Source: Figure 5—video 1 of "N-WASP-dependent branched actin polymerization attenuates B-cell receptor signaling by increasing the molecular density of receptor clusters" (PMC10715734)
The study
The authors place mouse splenic B-cells on planar lipid bilayers carrying a Fab' fragment that binds the B-cell receptor (a stand-in for membrane antigen), and film the area of the cell touching the bilayer (the contact zone), with drugs or gene knockouts affecting actin regulators.

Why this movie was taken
To follow F-actin and non-muscle myosin II (NMII) together in living cells. Primary B-cells express LifeAct-RFP (F-actin) and GFP-NMIIA. Displayed colours are swapped relative to the tags: LifeAct green, NMII red. Left block: DMSO (vehicle). Right block: wiskostatin (Wisko, 10 µM), an N-WASP inhibitor. Both were given 10 min before and during contact with the bilayer. Each block has IRM (top left; the contact zone appears dark), LifeAct (top right), NMII (bottom left) and merge (bottom right). Fluorescence is TIRF, near the bilayer only. One frame per 2 s, played 20x faster; the clock is min:sec, blank in the first frame and 05:00 in the last. Scale bar 2 µm.

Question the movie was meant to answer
How are F-actin and NMII distributed in the contact zone over time, and does this differ between DMSO and Wisko?

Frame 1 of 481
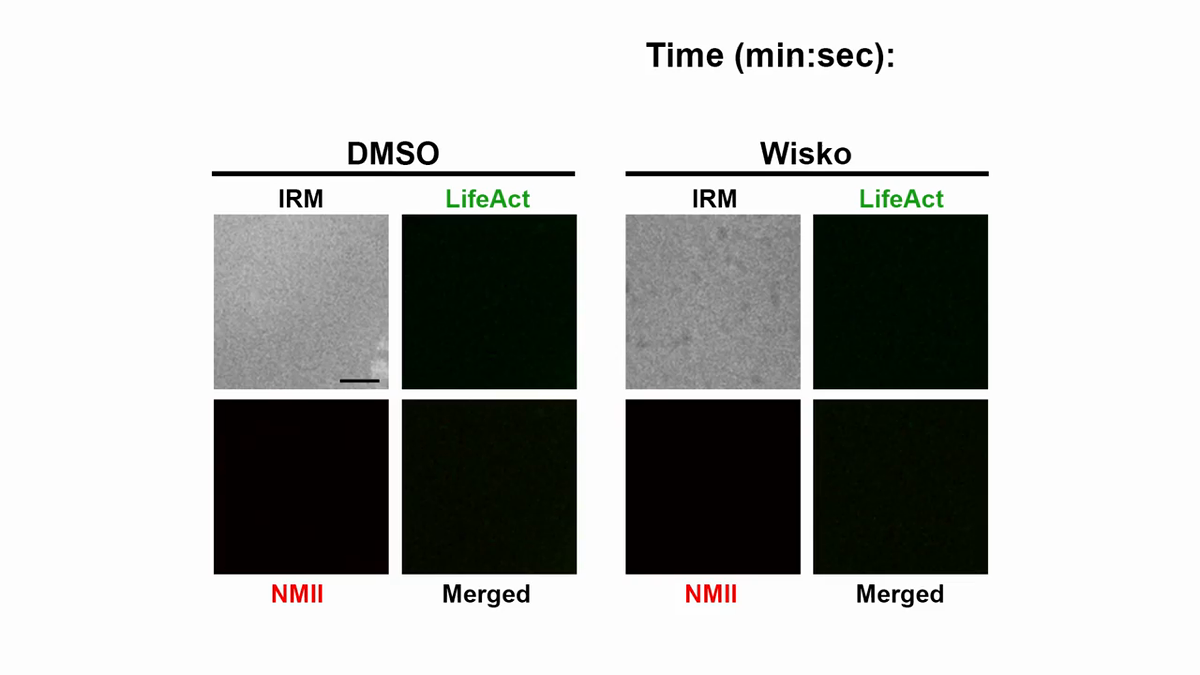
A splenic B-cell meeting membrane-bound antigen spreads over it, gathers B-cell receptors (BCRs) into clusters, then usually contracts and pulls them together. Here a mobile Fab' on a lipid bilayer stands in for antigen. From other work, BCR signalling activates WASP and N-WASP, which switch on Arp2/3 to build branched actin. The branched network at the edge pushes the membrane outward, Arp2/3 also builds actin foci in the interior, and formins make the linear filaments between them (PMC6917489). NMII assembles bipolar minifilaments that slide actin and generate contraction. B-cells lacking N-WASP spread wider and contract later (PMC3818172). Wiskostatin stabilises autoinhibited N-WASP, so the comparison asks whether N-WASP-dependent actin is needed to organise F-actin and recruit NMII during contraction. WASP may still support spreading, and at 10 µM the drug also disturbed actomyosin-driven division of HeLa cells in a way that loss of N-WASP or Arp2/3 did not reproduce (PMC2527559).

Neither the DMSO nor the wiskostatin cell has yet formed a contact zone: IRM shows no broad dark footprint where membrane lies close to the bilayer, and LifeAct and NMIIA are at background. This does not mean that the cells lack actin or myosin; TIRF reports only molecules within roughly 100–200 nm of the bilayer, and a cell could be suspended just above. This is therefore the pre-contact baseline, with drug already present but no visible difference between treatments.

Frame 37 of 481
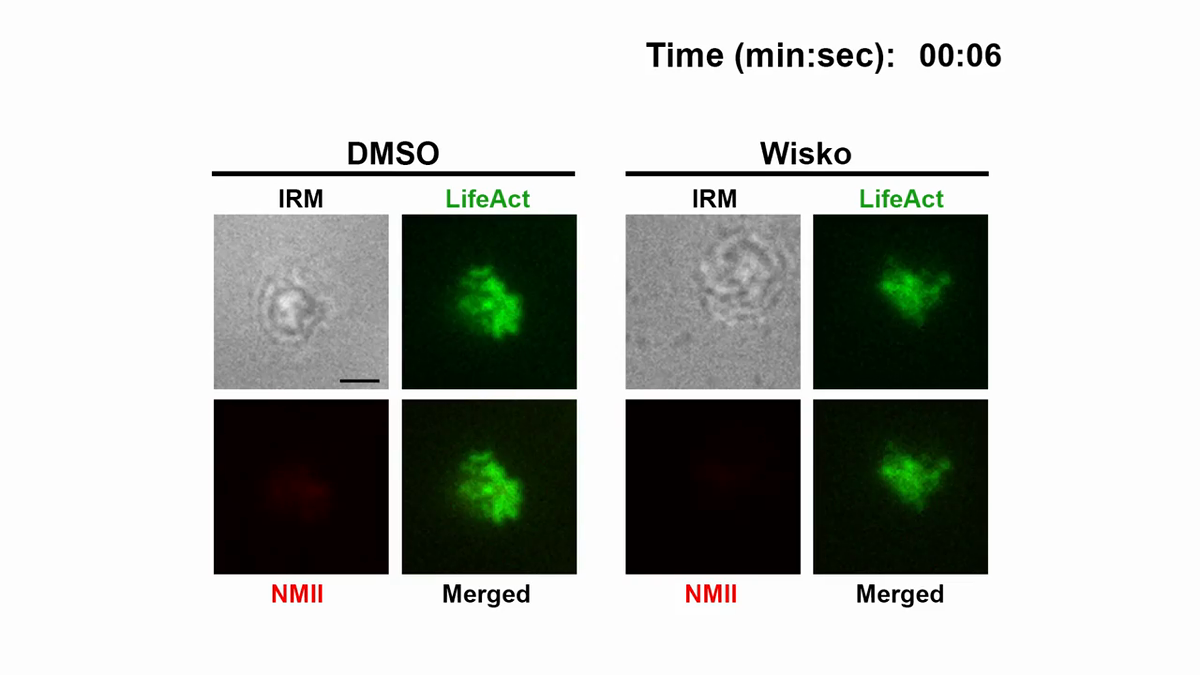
Both B-cells have just landed and are bringing their actin-rich cortex down to the Fab'-coated bilayer. The wiskostatin cell arrives first, and its contact stays small and shifts sideways for several seconds before its LifeAct strengthens, as if it were loosely held while BCRs find ligand. The DMSO cell arrives later, but its LifeAct grows from faint spots to a broad patch within about 8 s.

F-actin is patchy and ridged in both. IRM shows concentric interference rings rather than a solid dark footprint, and under the DMSO cell the centre switches from dark to bright between 0:00 and 0:02, so the rounded underside is still moving up and down above the bilayer while touching is uneven, probably through microvilli or membrane folds. Much of the early LifeAct rise may be existing cortex entering the TIRF layer, with new Arp2/3-driven assembly adding to it. N-WASP inhibition evidently does not prevent this first actin-rich contact.

NMIIA is only a dim haze, slightly stronger in the DMSO cell, with no arcs or ring. This looks like diffuse or cortical myosin rather than an organised contractile array, and expression differences could explain the gap.

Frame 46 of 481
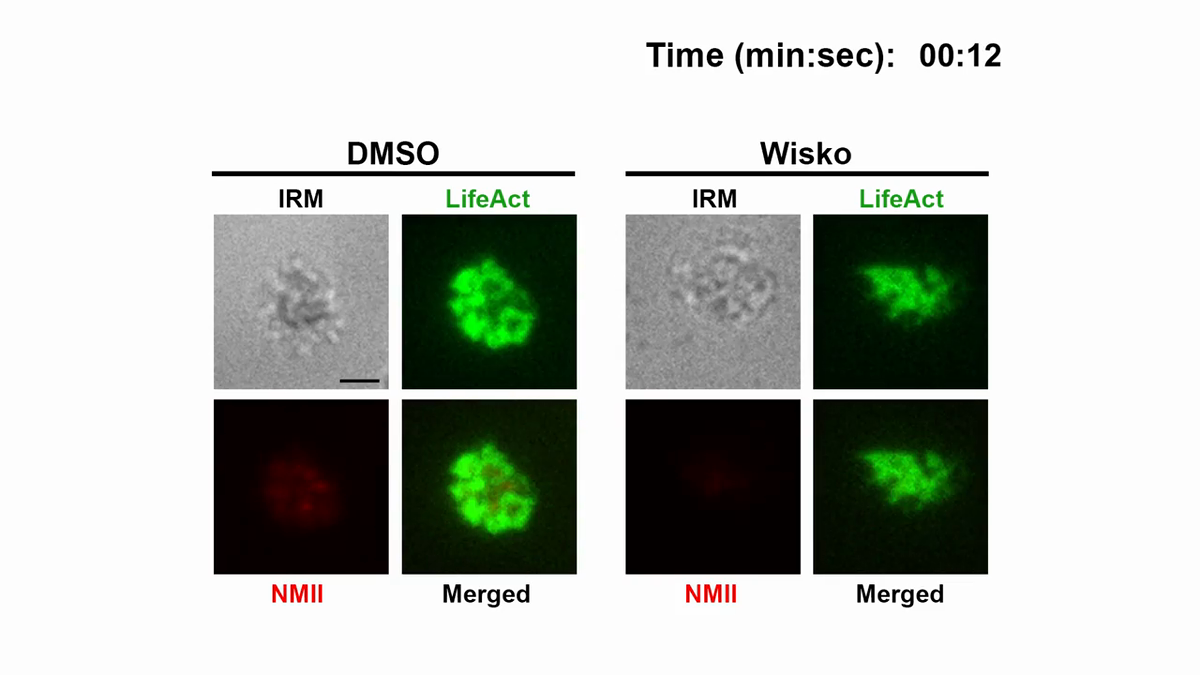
The DMSO cell is now turning its patchy touch into a firm, spreading contact. Within 6 s its F-actin grows from separate ridges into a brighter, rounded network that is densest near the edge and encloses small actin-poor gaps, while IRM darkens beneath the middle as membrane is drawn closer to the bilayer. LifeAct keeps brightening as the footprint fills out, which fits BCR-triggered Arp2/3 assembly, although more cortex settling into the TIRF layer must contribute.

NMIIA also rises in this cell, with faint spots appearing mainly in the interior where LifeAct is weaker. These may be early minifilaments behind the branched network, but there is no arc or ring, and the cell is still expanding.

The wiskostatin cell landed first yet lags: its F-actin stays ragged, with ridges that reshape from frame to frame, its IRM contact remains broken, and NMIIA barely rises. N-WASP may help consolidate early contact, but one cell per treatment, landing differently, cannot establish that.

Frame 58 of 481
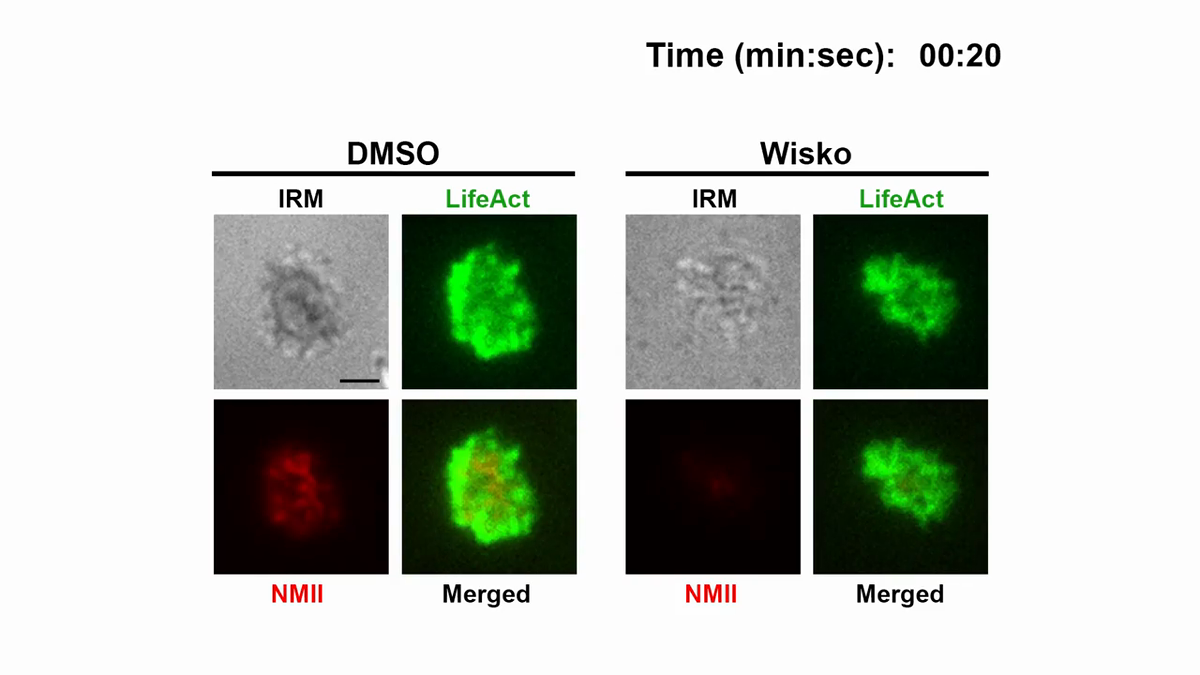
The DMSO cell is now sorting its contact zone into a branched-type actin margin and a myosin-rich interior. Over 8 s NMIIA climbs steadily, from faint spots to short, curved strands that partly link up, lying inside the dense LifeAct border. Interior NMIIA nearly doubles while interior LifeAct stays level, so cortex settling into the TIRF layer cannot easily explain the rise. More likely, BCR signalling is activating myosin, and minifilaments are assembling on actin behind the edge.

The actin-poor gaps have largely filled, the margin has become ragged and spiky, and IRM shows a broader, more continuous dark footprint. The contact is still widening quickly, by about a third in these 8 s, so NMIIA is accumulating well before any contraction, and it has not formed a closed ring.

The wiskostatin cell also spreads by about a third, but from a smaller start, and its F-actin becomes a somewhat smoother-edged patch. IRM stays broken, and NMIIA rises only to a weak central haze with one faint spot. This fits poorer myosin recruitment without N-WASP activity, though looser adhesion or lower GFP-NMIIA expression could also contribute.

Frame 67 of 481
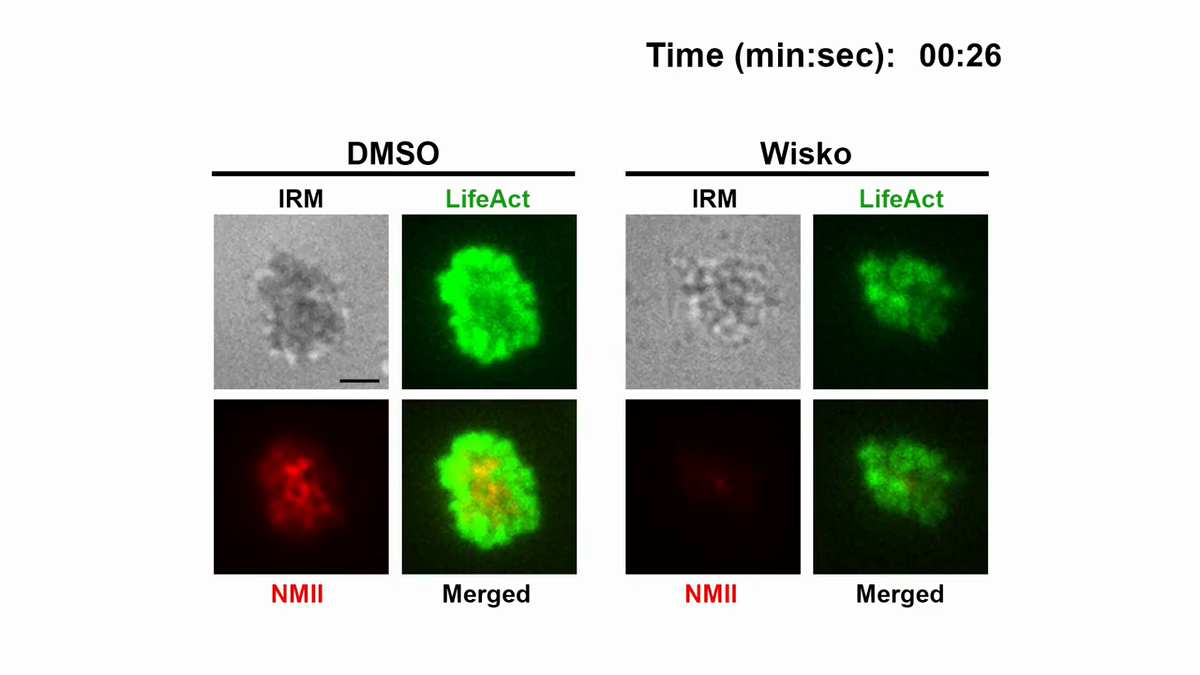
The DMSO cell keeps spreading while its myosin condenses in the interior. The spiky actin margin fills in within about 4 s and becomes a broad, lobed band that pushes out a little further, and IRM shows a wider dark footprint, as expected if Arp2/3 networks fill the spaces between protrusions. NMIIA becomes more uneven: strands near the centre brighten and form a small loop, while the surrounding signal stays a diffuse haze. Minifilaments are probably coalescing on interior actin, through local assembly or inward flow, which this interval cannot separate. The footprint is not shrinking, and there is still no peripheral arc or ring.

In the wiskostatin cell, F-actin instead fades across the patch, by about a quarter overall and most on one flank, while NMIIA holds or rises slightly as a faint haze with one central spot. IRM remains mottled but darkens slightly, so the membrane is rippled over the bilayer without lifting overall. Weak actin replenishment without N-WASP is therefore a likelier cause of the loss than cortex leaving the TIRF layer.

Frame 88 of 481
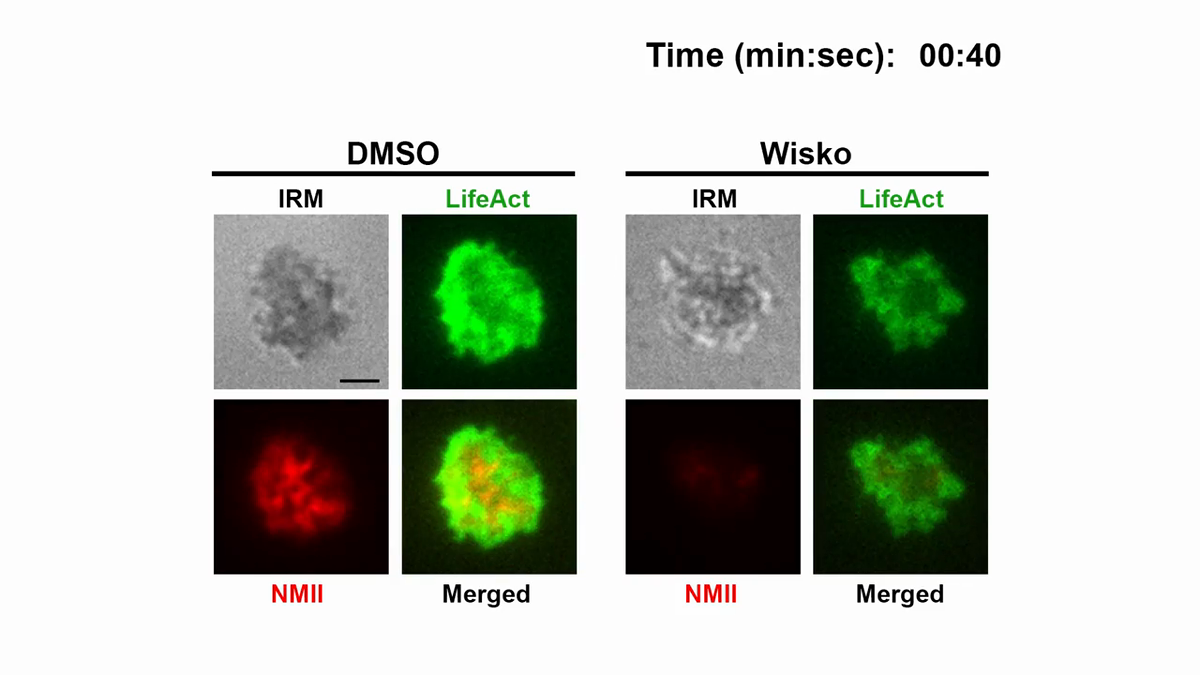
The DMSO cell is reaching the end of its fast spreading while myosin extends through its interior. Its footprint reaches about 29 µm² by 0:30 and then stops growing, and the LifeAct margin turns from a broad, smooth band into a slightly dimmer, more uneven one, while interior F-actin holds its level. Meanwhile NMIIA spreads from the central strands into a mesh of short strands and patches reaching the inner side of that margin. NMIIA in the contact rises by nearly half in total, and near the margin it rises where LifeAct falls, so this is probably minifilament assembly on remodelling actin rather than the membrane simply settling. Shrinkage has not begun, and NMIIA forms a mesh rather than a ring.

The wiskostatin cell first stalls, narrowing slightly to a wedge, then from about 30 s spreads again as irregular lobes around an actin-poor centre, where IRM darkens. Its earlier LifeAct fading was therefore not a lasting loss of spreading ability. WASP or residual N-WASP activity could drive this Arp2/3-dependent spreading. NMIIA accumulates slowly but remains faint, with a few dim patches, so spreading alone is not enough to bring in myosin as in the control, though reporter levels may differ.

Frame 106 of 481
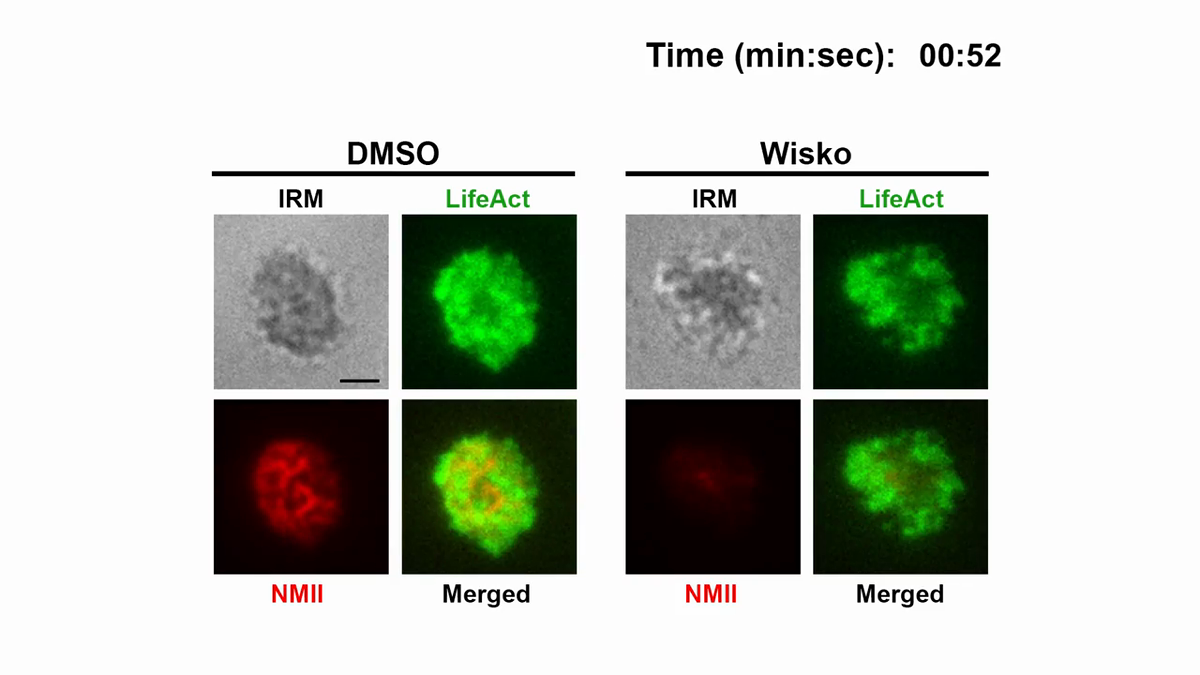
The DMSO cell has stopped spreading and is reorganising its actomyosin, with a first hint of contraction. Its NMIIA does not brighten, but resolves from patches into sharper, curved strands: some outline a small central loop, while others form a partial arc just inside the actin margin on one side. Minifilaments are probably aligning on actin bundles as they pull, although local turnover could give the same pattern. LifeAct dims, most at the formerly dense margin, and becomes more even, consistent with slower Arp2/3 assembly as protrusion ends; bleaching may add to this. IRM shows a smoother-edged footprint, and the actin outline is less than a tenth smaller.

The wiskostatin cell keeps spreading by remodelling its edge, from about 23 to 26 µm². Its lobes thin and break up, then LifeAct recovers on one side, leaving a ragged, interrupted border around the actin-poor centre. IRM remains dark centrally and uneven peripherally. NMIIA keeps accumulating slowly but is still a faint haze with a small central streak, so an actin-rich periphery here is not accompanied by myosin arcs.

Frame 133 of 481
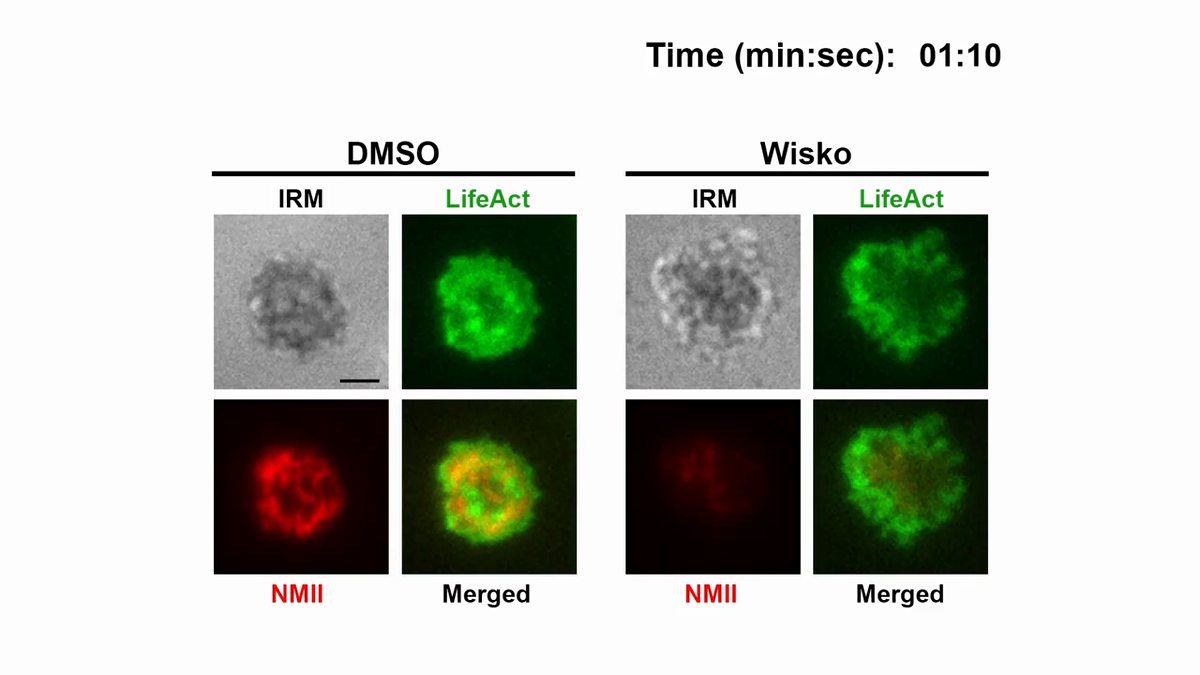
The DMSO cell is now assembling its myosin into a ring and contracting modestly. The central NMIIA loop breaks up within about 8 s, then NMIIA brightens along curved strands that link into a nearly continuous, uneven ring just inside the LifeAct margin. Meanwhile a pointed edge withdraws, and the elongated footprint becomes rounder and slightly smaller. NMIIA falls in the centre and rises nearer the margin while its total in the contact changes by only about 6%, so the ring is built mainly by redistribution, through movement or by disassembly in the centre and reassembly outside. Such a ring at the onset of contraction is also reported for other B-cells on Fab' bilayers (PMC9047714). LifeAct thins at margin and centre alike, leaving some actin foci inside the ring. Because NMIIA near the margin rises as LifeAct falls, membrane lifting out of the TIRF layer is an unlikely cause.

The wiskostatin cell is still spreading, from about 26 to 33 µm²: after a brief dimming, its LifeAct lobes extend and merge into a broader, more continuous border around an actin-poor centre. Its total NMIIA climbs by nearly half as the contact widens, but only as haze, a short central streak and then a few short strands off-centre, without a ring. Residual WASP activity could sustain this protrusion, since WASP phosphorylation rises when N-WASP is inhibited (PMC3818172), while N-WASP inhibition limits the switch to contraction.

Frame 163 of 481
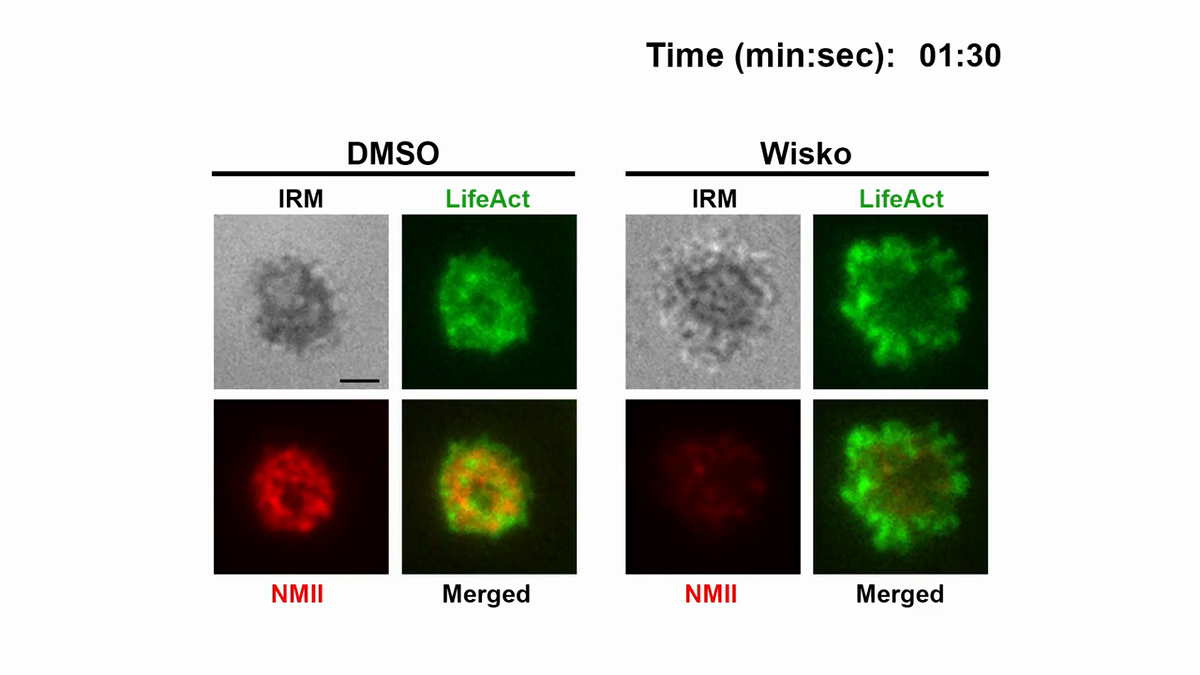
The DMSO cell is now contracting, with its myosin ring tightening as the contact zone shrinks. Over 20 s the NMIIA strands draw closer together into a smaller ring around a myosin-poor centre, while the LifeAct footprint narrows from about 25 to 22 µm² and its margin thins. Ring and edge move inward together, as expected if minifilaments pull on actin arcs coupled to the margin while Arp2/3 protrusion wanes; in other work, blocking NMII delays this contraction (PMC9047714). The IRM footprint shrinks too but stays as dark as before, so the LifeAct dimming is not the membrane lifting and more likely reflects lost filaments, with bleaching possibly adding to it.

The wiskostatin cell still spreads rather than contracts, from about 33 to 36 µm². Its actin border protrudes and withdraws locally, with a net gain, ending as separate clumps and lobes around a wide, actin-poor centre. NMIIA keeps accumulating: it briefly outlines a small off-centre loop, then appears as faint spots scattered more widely inside the border. Some myosin assembly therefore persists, but these spots do not join into a tightening ring, perhaps because N-WASP-dependent actin is needed to build or connect the arcs.

